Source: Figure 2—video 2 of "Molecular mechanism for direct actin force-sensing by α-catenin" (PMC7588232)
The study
The authors use purified proteins, with no cells, to ask whether mechanical force on actin filaments affects how the adhesion proteins α-catenin and vinculin bind to them.

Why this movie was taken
It is the TIRF assay for the wild-type actin-binding domain (ABD) of human αE-catenin. Two myosin motors that walk in opposite directions, myosin V (plus-end directed) and myosin VI (minus-end directed), are fixed at random on a coverslip and hold non-stabilised actin filaments. Without ATP the motors are in rigor and only anchor the filaments; with ATP (100 µM) they are active and can pull on them. Left panels: actin (30% rhodamine-labelled). Right panels: Halo-tagged ABD labelled with JF-646, 2 µM in solution, so free ABD adds background. Top: no ATP. Bottom: with ATP. The two conditions were recorded one after the other in the same chamber, not at the same time. Images were taken every 2 s; the printed clock runs from 0 to 100 s. Scale bar 20 µm.

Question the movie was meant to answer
How do the filaments and the ABD signal on them compare without and with ATP?

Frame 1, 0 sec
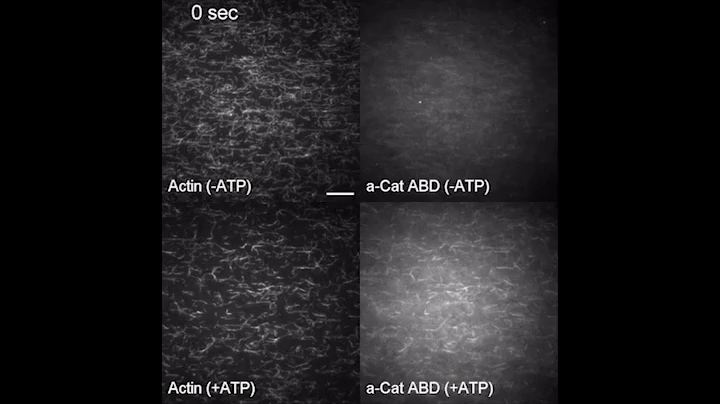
The αE-catenin ABD is the part of the adherens junction that grips actin: in cells, α-catenin joins the cadherin–β-catenin complex to F-actin, and other work shows that pulling on that link strengthens it. This assay asks a different question: whether force on the filament itself makes the filament a better binding site. Surface-fixed myosin V and VI walk toward opposite filament ends, so a filament held by both, with ATP, can be put under load; in rigor they only tether it.

Without ATP, the motors hold a dense mat of filaments, many lying along a shared axis, probably set by flow during loading. The ABD there is mostly a diffuse haze of free protein with faint streaks that follow the actin, so some is bound, but little. With ATP, fewer filaments remain, many bent or curved, and the ABD picks out many of them, matching their shapes in the actin channel. Because this field was recorded separately, the clock's zero need not be the moment ATP arrived, and the motors may already have been working.

For the same actin signal, filaments with ATP carry about two and a half times more ABD signal. The haze is also about 1.7 times brighter there. If brighter excitation explains the haze, the real gain in binding is nearer one and a half fold. That fits force-enhanced binding, but one frame cannot show motion or tension.

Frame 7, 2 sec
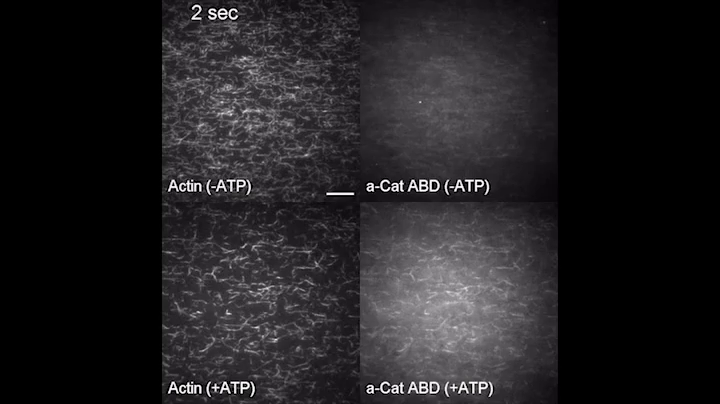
Over these two seconds neither condition visibly reorganises. Without ATP, the rigor motors hold the filament mat in place, and the ABD stays a haze with faint streaks. With ATP, the filaments keep nearly the same bends and crossings, and the ABD still marks the same ones, including the long curved filament below the central cluster. The ABD pattern is therefore not a momentary fluctuation. It is probably a steady level maintained as individual ABDs bind and leave, although exchange cannot be seen here.

The stillness does not show that the motors are stalled against each other. At 100 µM ATP these myosins would probably move an unopposed filament well under a micrometre in this time, close to the limit of what can be seen at this scale. The ABD signal with ATP dims slightly on filaments and background alike, so bleaching or illumination is a likelier cause than ABD release.

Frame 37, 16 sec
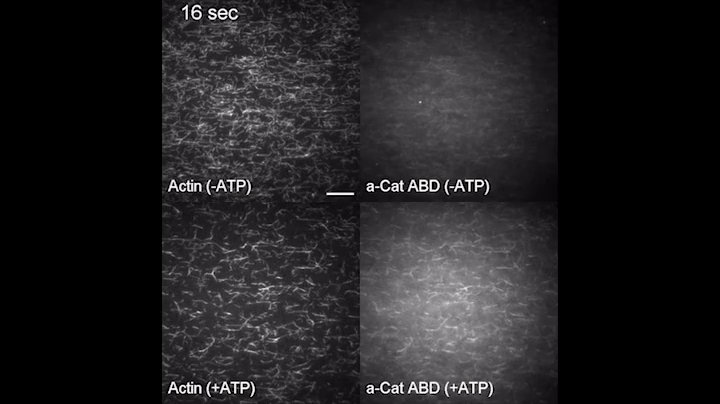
With ATP, most filaments are held rather than merely slow: an unopposed filament should probably have moved a few micrometres in 14 s, yet the long curved filament below the central cluster and many others keep their place and shape. Opposing pulls from myosin V and VI would do this, but so would inactive or purely tethering attachments. In the paper's companion movies with only one motor type, most filaments also stay put, so holding still is not by itself a sign of a tug-of-war.

Looser segments do move. A small hooked filament just above the long one loses its upright arm between 10 and 12 s in both channels, while its flat base stays bright in actin and ABD at 16 s. The arm has therefore folded flat, lifted out of the TIRF layer or broken off, and the filament has not left as a whole. In the central cluster, a lower-left limb that was bright in actin and ABD at first is gone by about 10 s. Such joint losses fit actin moving or letting go better than ABD unbinding alone.

Without ATP, the rigor-held mat does not visibly rearrange and its ABD streaks stay faint, so more time alone does not bring out the binding seen with ATP.

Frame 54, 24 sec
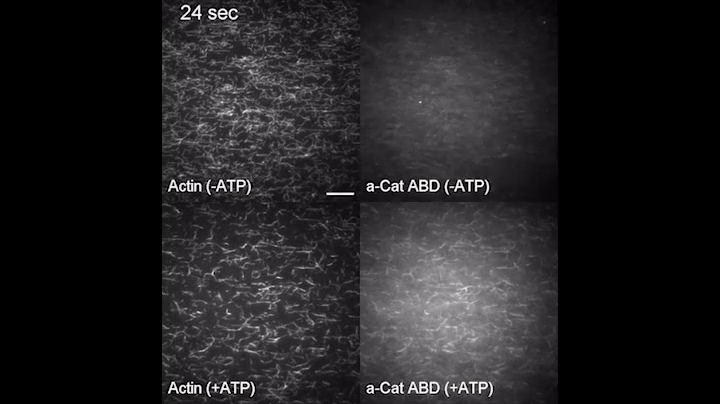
With ATP, the motors appear to be reshaping a few filaments while most of the network stays held. The short filament just above the long curved one, flat since 12 s, regains its upright arm by 18 s and is still a hook at 24 s. The arm returns to the same place on the same base, so it probably folded down or lifted away and came back rather than breaking. ABD stays brightest on the base and marks the returned arm more weakly. Above the central cluster, an open actin arc closes into a small ring by 24 s, without a matching ABD ring.

Motors gripping different points along a flexible filament could do this, although a poorly tethered segment could also swing thermally. These local changes make wholly inactive motors less likely, but do not show that every stationary filament is under tension. Bending also loads a filament unevenly, so ABD on a hook does not by itself report pulling.

The long filament keeps its place and ABD signal. Without ATP, the rigor-held mat and its faint ABD streaks show no comparable change, so sustained tethering alone still does not raise binding.

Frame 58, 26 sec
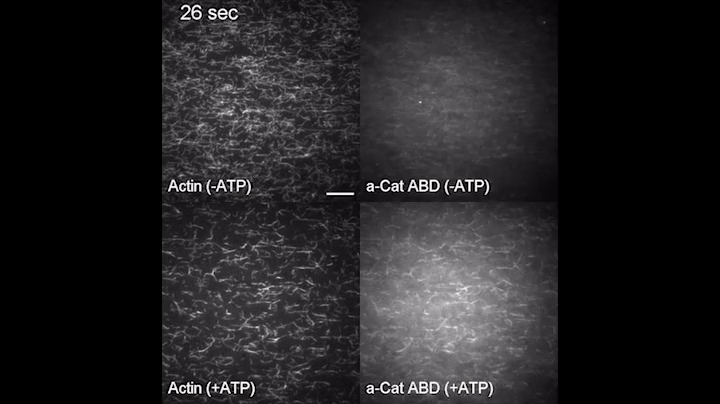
With ATP, a loosely held filament opens while the rest of the network stays put. The small actin ring above the central cluster, closed at 24 s, loses its right-hand side by 26 s, but its top and left side remain in place as an open arc. ABD shows no distinct ring at either time. A loss this fast and local, with part of the filament still there, fits a free end swinging open or lifting out of the thin TIRF layer better than loss of the whole filament. Breakage by bending alone seems unlikely: the ring was roughly 5 µm across, and in other work actin usually tolerates much tighter curves, although motor pulling could add to the load.

The ABD brightens by about a tenth at 26 s on filaments and haze alike, so this step is probably illumination or excitation depth rather than new binding. The upright hook and the long curved filament persist and remain marked. Without ATP, the rigor-held mat and its faint ABD streaks do not visibly change, which is consistent with motor cycling destabilising some attachments.

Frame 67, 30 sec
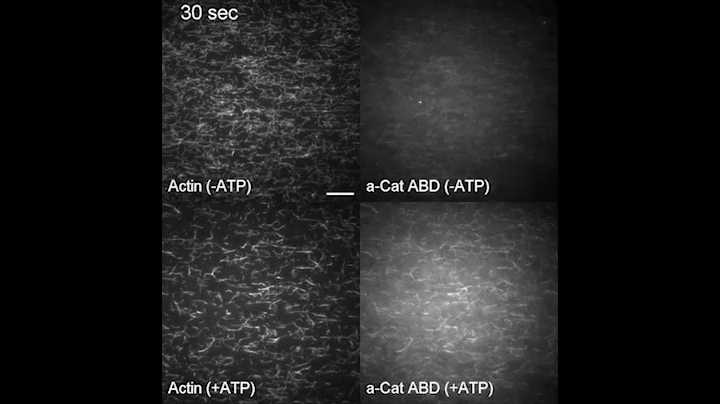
With ATP, the motors appear to have rearranged part of the central cluster. The filaments crossing there at 26 s give way by 28 s to a flatter, more aligned group that is still present at 30 s, and the ABD adopts the same new outline. Either motors pulled a crossing filament into line, or a segment settled back onto the surface where the lower-left limb lay during the first seconds; the crowding hides which. Straightening would fit slack being taken up under opposing pulls, but alignment alone does not measure tension. ABD on the new limb rises along with its actin, so the change need not mean better binding. It does show that the ABD pattern keeps up with actin within about one 2 s step, either by riding on moved filaments or by rapid exchange.

The upright hook and long curved filament stay held and ABD-marked. Without ATP, one short, upright actin fragment becomes visible low in the mat by 30 s, probably landing or swinging into the TIRF layer, with no distinct ABD counterpart. Tethering in rigor is therefore not perfectly rigid, but the rest of the mat keeps its arrangement and ABD binding remains faint.

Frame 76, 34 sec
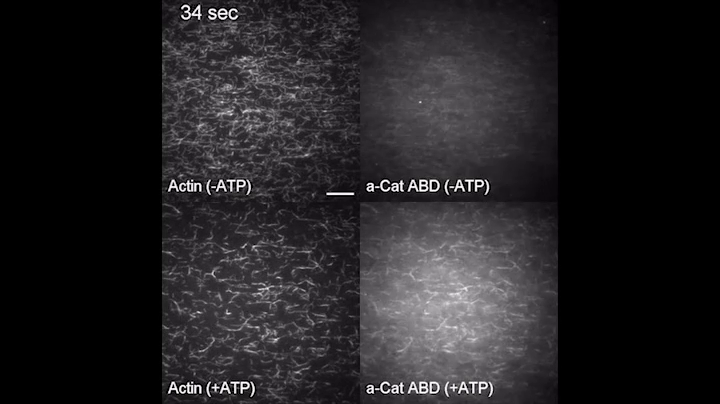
With ATP, the motors keep reshaping individual filaments without pulling the network apart. In the central cluster, the flat group that formed by 28 s loses much of its bright lower-left part by 34 s, in actin and ABD together. The alignment was therefore short-lived. If it reflected slack being taken up, some of that hold has since been lost, though a neighbour letting go would look similar. The joint loss points to actin moving or leaving rather than ABD alone unbinding.

Above and to the left of the cluster, an angled filament keeps its corner and arms through these 4 s, still traced by ABD, so the change is confined to the looser segments. The upright hook and the long curved filament also stay held and marked.

Without ATP, the short upright fragment that appeared by 30 s is still there but dims by 34 s, as expected if it is lifting or swinging partly out of the TIRF layer. The mat around it keeps its arrangement and ABD binding remains faint.

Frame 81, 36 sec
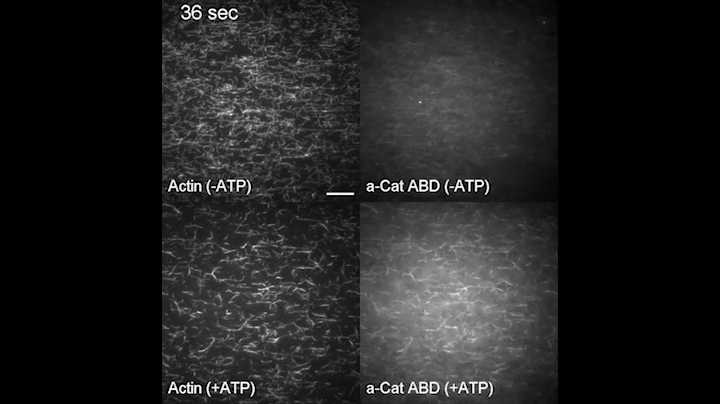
With ATP, the network mostly holds through this interval. The central cluster keeps the less aligned arrangement it had reached by 34 s, and the upright hook and long curved filament stay in place with ABD still on them. The motors' rearrangements are therefore intermittent and local: a few filaments shift in one step, then the attachments hold again. Balanced pulling or a lull in motor activity on those filaments would look the same here.

The long filament has now stayed ABD-marked for 36 s. In other work, individual bonds between α-catenin and actin usually last seconds or less, so this signal is probably replenished from the free ABD in solution rather than carried by the same molecules throughout, though the movie cannot resolve exchange.

Without ATP, the short upright fragment that was fading at 34 s is gone by 36 s, after roughly 6 s near the surface, so a loosely held piece can come and go even in rigor. The rest of the mat and its faint ABD streaks do not visibly change, and the difference in filament-shaped ABD contrast between conditions persists.

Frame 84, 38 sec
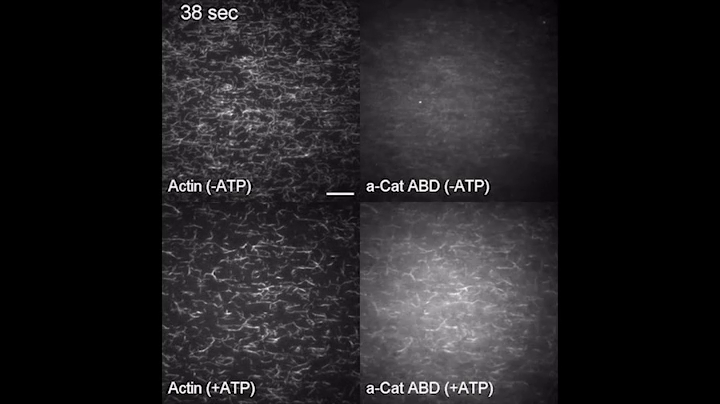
With ATP, most held filaments stay put, but the small arc above the central cluster begins to close again: its lower-right side reappears in actin by 38 s, and ABD marks the same arc. A tethered filament whose free part swings back to the surface would do this. The central cluster keeps its less aligned arrangement, and the upright hook and long curved filament hold their shapes with ABD still along them. Any motor stepping on these filaments is either balanced by opposing attachments or too small to see here. The stillness alone cannot separate a loaded filament from one that is simply tethered.

The ABD signal with ATP rises slightly, but the haze between filaments rises along with the filaments. That points to a small change in illumination or display rather than new ABD binding, which should raise filaments above their surroundings.

Without ATP, the rigor-held mat keeps its layout and ABD shows only faint streaks, so the contrast between conditions is unchanged.

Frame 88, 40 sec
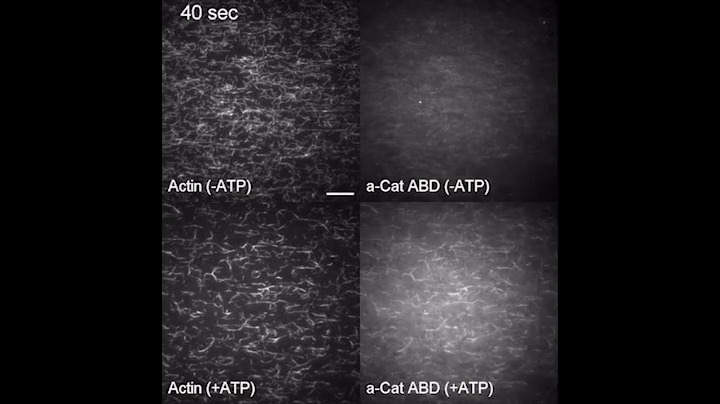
With ATP, loosely held actin moves while the motors hold most of the network. The small ring above the central cluster is closed in actin at 40 s, where it had opened by 26 s, so that filament had probably swung open or partly left the TIRF layer while still tethered, and breakage is less likely. ABD outlines much of the ring, including its lower-right arc, so this strongly bent filament is a usable binding site whether or not it is pulled.

Between the ring and the angled filament to its left, an upright segment becomes clear by 40 s in both channels, probably landing or swinging into the TIRF layer; a segment stood near the same place during the first 14 s. The upright hook, the long curved filament and the central cluster stay marked. ABD signal dims over filaments and haze together, undoing the rise at 38 s and supporting an illumination fluctuation rather than binding and release.

Without ATP, the rigor-held mat and its faint ABD streaks show no lasting change.

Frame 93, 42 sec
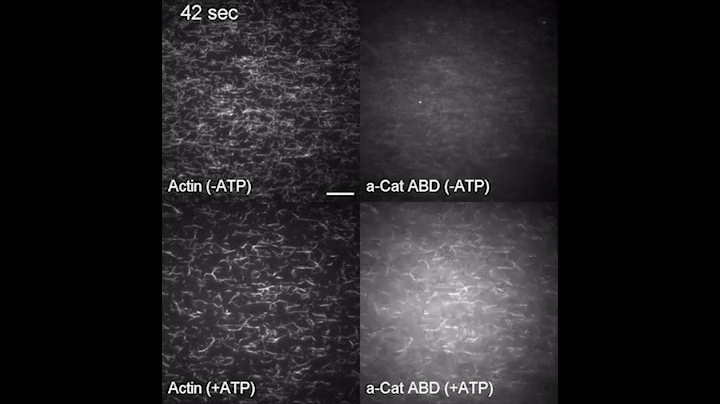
With ATP, the motors keep the actin network almost unchanged over these two seconds, so the sudden brightening in the ABD channel probably does not report a wave of new binding. The haze rises by about a sixth while the filaments rise by only a few per cent, whereas force-enhanced binding should raise filaments above their surroundings. A change in illumination or in the depth of solution being excited is likelier, because total free ABD should not jump this fast in an undisturbed chamber. Fine detail is also smoothed in this frame, so the weaker streaks cannot be read as ABD release.

The long curved filament keeps its place in actin and remains ABD-marked, though its left part is harder to follow against the haze. The central cluster also holds. The small ring is still closed in actin, and parts of its ABD outline can still be made out through the haze.

Without ATP, the rigor-held mat and its faint ABD streaks are essentially unchanged.

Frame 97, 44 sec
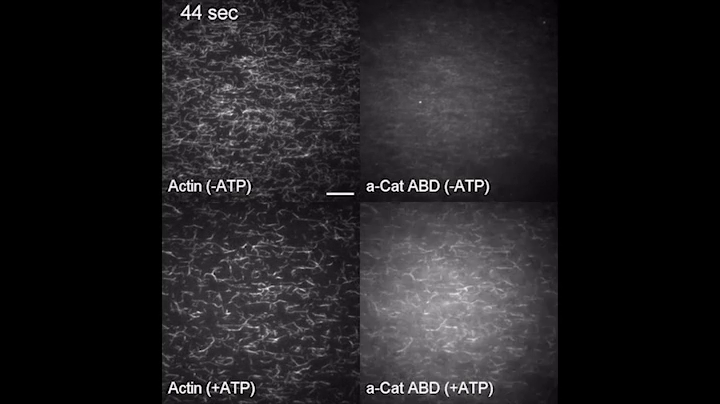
With ATP, the ABD stays on the same held filaments while the extra haze seen at 42 s largely subsides, which supports reading that brightening as an illumination or excitation-depth fluctuation rather than a wave of binding. Many fainter filaments are easier to pick out again at 44 s, in places that still match actin, so their apparent loss was not ABD release. A real two-second pulse of free ABD would probably have raised binding along the filaments too, and nothing in the actin suggests a burst of pulling that could have driven extra binding.

The motors keep the central cluster and the long curved filament in place, both clearly ABD-marked. The upright hook persists with its ABD brightest on the flat base and weaker on the arm, as since 18 s, so there is no sign of new unbinding. The small ring remains, a little weaker on its right side in actin, and ABD now outlines it clearly.

Without ATP, a small oblique actin piece shows weakly near where the fragment left by 36 s; the mat and its faint ABD streaks do not otherwise change.

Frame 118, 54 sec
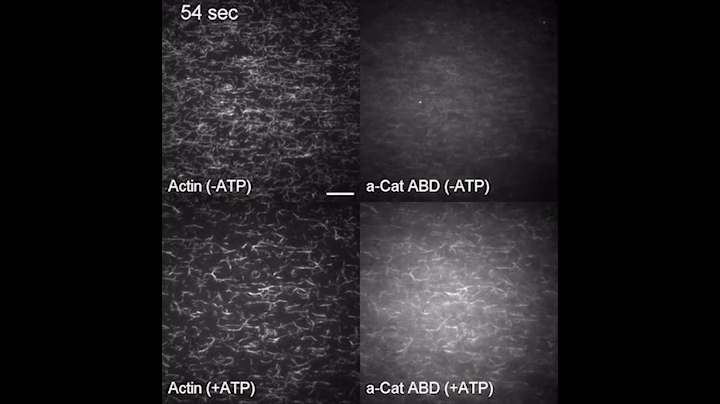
With ATP, the central cluster moves back into a flatter arrangement. Its lower-left limb, weak through 50 s, about doubles in actin by 52 s and joins its neighbours in a shallow curve that stands out in ABD as well at 54 s. This resembles the grouping seen at 28–30 s, so these filaments seem to move between configurations while remaining tethered. Motors taking up slack could do it, and the ABD gain could reflect tension on realigned filaments, but overlapping filaments, or actin settling deeper into the TIRF layer, would brighten both channels too.

The small ring stays closed from 46 to 54 s, fading somewhat on its right side by the end, and ABD traces it throughout. A strongly bent filament can evidently bind ABD, whether or not it is pulled. The upright segment beside the angled filament also remains, marked by ABD.

The long curved filament stays held and marked. Without ATP, a short oblique actin fragment shows low in the mat at 44–48 s, where one left by 36 s, and is gone by 54 s with no ABD counterpart; the rest of the mat and its faint ABD streaks are essentially unchanged.

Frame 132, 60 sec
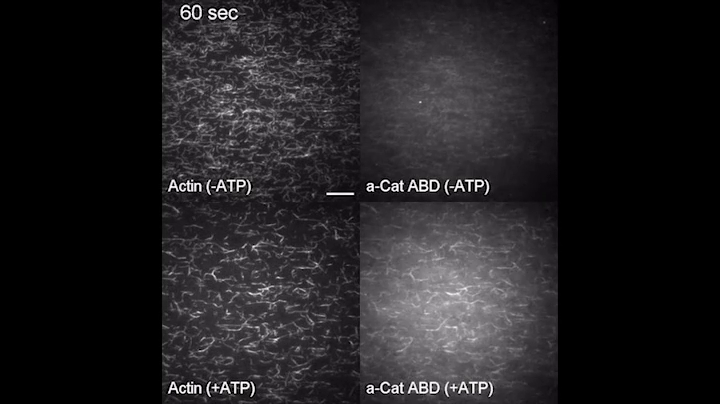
With ATP, the motors keep the central cluster in the flatter arrangement it had reached by 54 s. Its shallow curve persists through 60 s in both actin and ABD, so this grouping has outlasted the one seen at 28–30 s. The hold may reflect more balanced or better-anchored attachments, but a stable shape still cannot show how much tension the filaments carry.

The small ring above the cluster is less stable. Its right-hand side fades in actin at 56 s, is back at 58 s and fades again at 60 s, while ABD still traces the lower right at 60 s. The filament has therefore not left; its free part probably rises and falls within the TIRF layer. If the two channels are exposed in turn, a short delay between them could explain why one shows it and the other does not. The upright segment beside the angled filament leaves its position by 60 s, in actin and ABD together, so it was also loosely held.

The long curved filament stays held and ABD-marked. At 60 s, ABD is slightly dimmer on filaments and haze together, so this is not evidence of release. Without ATP, the rigor-held mat and its faint ABD streaks remain unchanged.

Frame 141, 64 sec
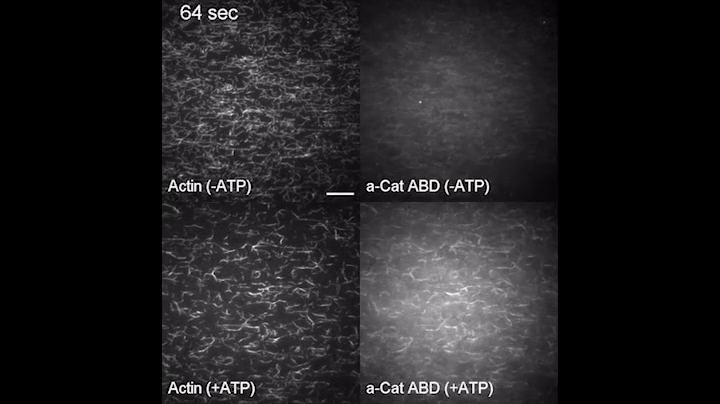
With ATP, the small filament above the central cluster has not broken: actin closes into a clear ring again by 62 s and stays closed at 64 s, with ABD outlining it alongside. This favours a loosely tethered filament whose free part dips partly out of the TIRF layer and returns. Because end-to-end tension should straighten a ring, its ABD signal may reflect baseline or curvature-related binding, though motors could still load parts of it.

The upright hook above the long filament begins to change: its flat base, bright in actin and ABD since the start, drops sharply in both by 64 s while the upright arm stays. The base has probably let go of the surface or swung, because ABD alone unbinding would have left its actin in place.

The central cluster keeps its flatter curve and the long filament its shape, both ABD-marked. Without ATP, a short upright actin fragment becomes visible again low in the mat, probably landing or swinging into the TIRF layer, so some actin there is loosely held too. ABD shows no clear counterpart.

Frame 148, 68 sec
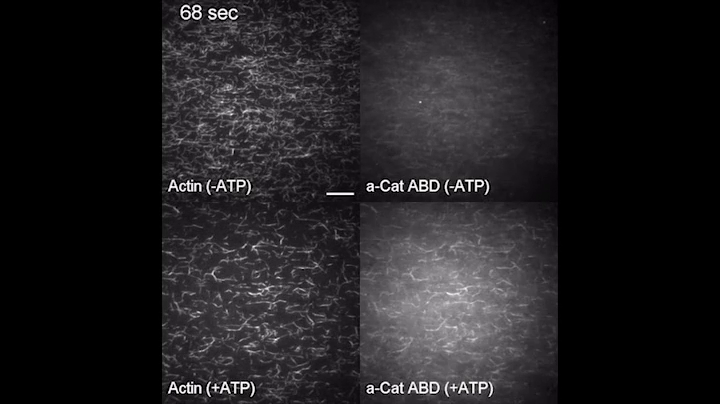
With ATP, the motors keep most filaments held while the small hook above the long filament changes form. By 66 s its flat base is largely gone in actin and ABD, and by 68 s the remaining arm tilts into a short oblique rod, still marked by ABD. A base tether has probably slipped, leaving the arm free to turn about another attachment; motors pulling on one end or thermal swinging could both do that.

The small ring above the central cluster stays closed through 68 s and ABD still outlines it, so this round of closure has lasted about 6 s. The angled filament above and to the left of the cluster keeps its corner and arms. The cluster and the long filament remain held and marked, so binding persists where the actin stays close to the surface.

Without ATP, the short upright fragment that appeared by 64 s remains, with no distinct ABD counterpart. It has therefore stayed near the surface for several seconds, while the surrounding rigor-held mat does not visibly change.

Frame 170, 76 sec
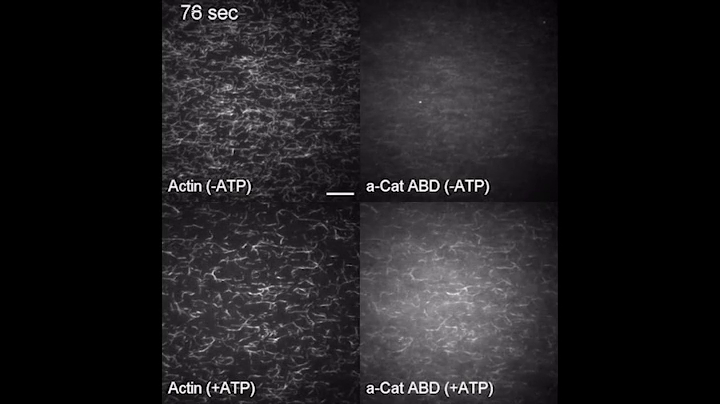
With ATP, the motors hold most of the network through these 8 s while two loose segments keep moving. The former hook above the long filament extends into a longer oblique rod by 72 s, still ABD-marked at 76 s. The small ring above the central cluster weakens from about 72 s and is open by 76 s, its right side lost in actin and its ABD outline fainter. The joint fading fits the free part of a tethered filament lifting or opening again rather than ABD letting go by itself.

The long curved filament keeps its rising limb and flat base in both channels, with only a slight ABD dip at the bend at 76 s, no larger than its usual fluctuation. The central cluster keeps its flatter arrangement and remains the strongest ABD-marked group, now held for over 20 s. That favours well-anchored attachments over a passing fluctuation, without measuring their load.

Without ATP, the short upright fragment stays near the surface with no distinct ABD counterpart. The rigor-held mat is unchanged, and its ABD haze dims slightly without any visible loss of actin, which fits bleaching or illumination better than unbinding.

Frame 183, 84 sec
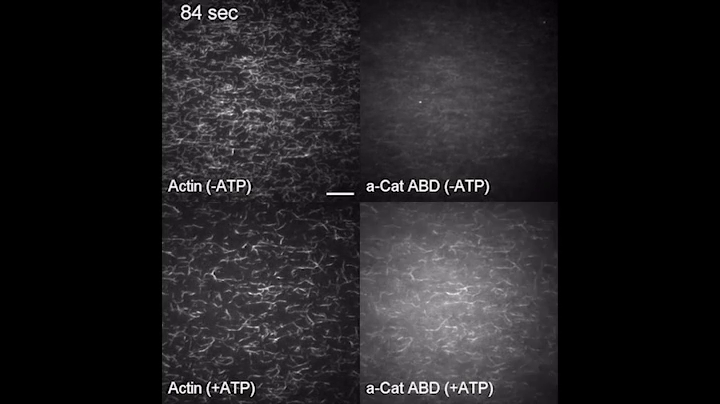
With ATP, the motors still hold the long curved filament, and ABD runs along its rising limb and flat base with little change at 84 s. The central cluster stays strongly marked, and the angled filament above and to its left keeps its shape, so the anchored part of the network is stable.

The loose segments keep fluctuating. The oblique rod above the long filament shortens at 82 s and is long again at 84 s, and ABD shortens with it; a rod lifting at one end and settling back would do this. The small ring above the cluster partly closes at 82 s and is open again at 84 s. Just right of the long filament's base, a crowd of short filaments thins slightly. Changes that reverse in one or two steps favour tethered segments swinging in and out of the TIRF layer over steady motor transport, though motors letting go and regripping could drive them.

ABD haze rises at 84 s, most toward the edges of the field, while filaments barely gain, so this is probably uneven illumination rather than new binding. Without ATP, the short upright fragment dims at 82 s and recovers; the rigor-held mat is unchanged, with ABD binding still faint.

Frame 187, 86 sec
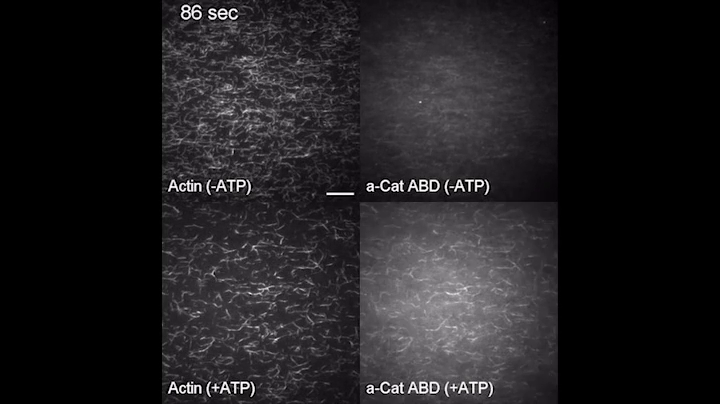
With ATP, the motors keep most of the network held, but a short stretch of the angled filament above and to the left of the central cluster becomes less distinct. At 84 s its corner runs continuously into the arm that points toward the cluster; by 86 s a gap opens at the bend in actin and weakens in ABD, while the corner and most of the arm remain. Filaments across the field also dim by several per cent in actin and ABD, so part of the weakening is not specific to this filament. Shared loss at the bend suggests it lifted slightly or shifted, rather than ABD simply letting go, although a break there cannot be excluded yet.

The long curved filament keeps its continuous ABD signal, and the cluster stays strongly marked. Without ATP, the short upright fragment dims slightly along with the actin around it, so this is not clear detachment; the rigor-held mat and faint ABD streaks are unchanged.

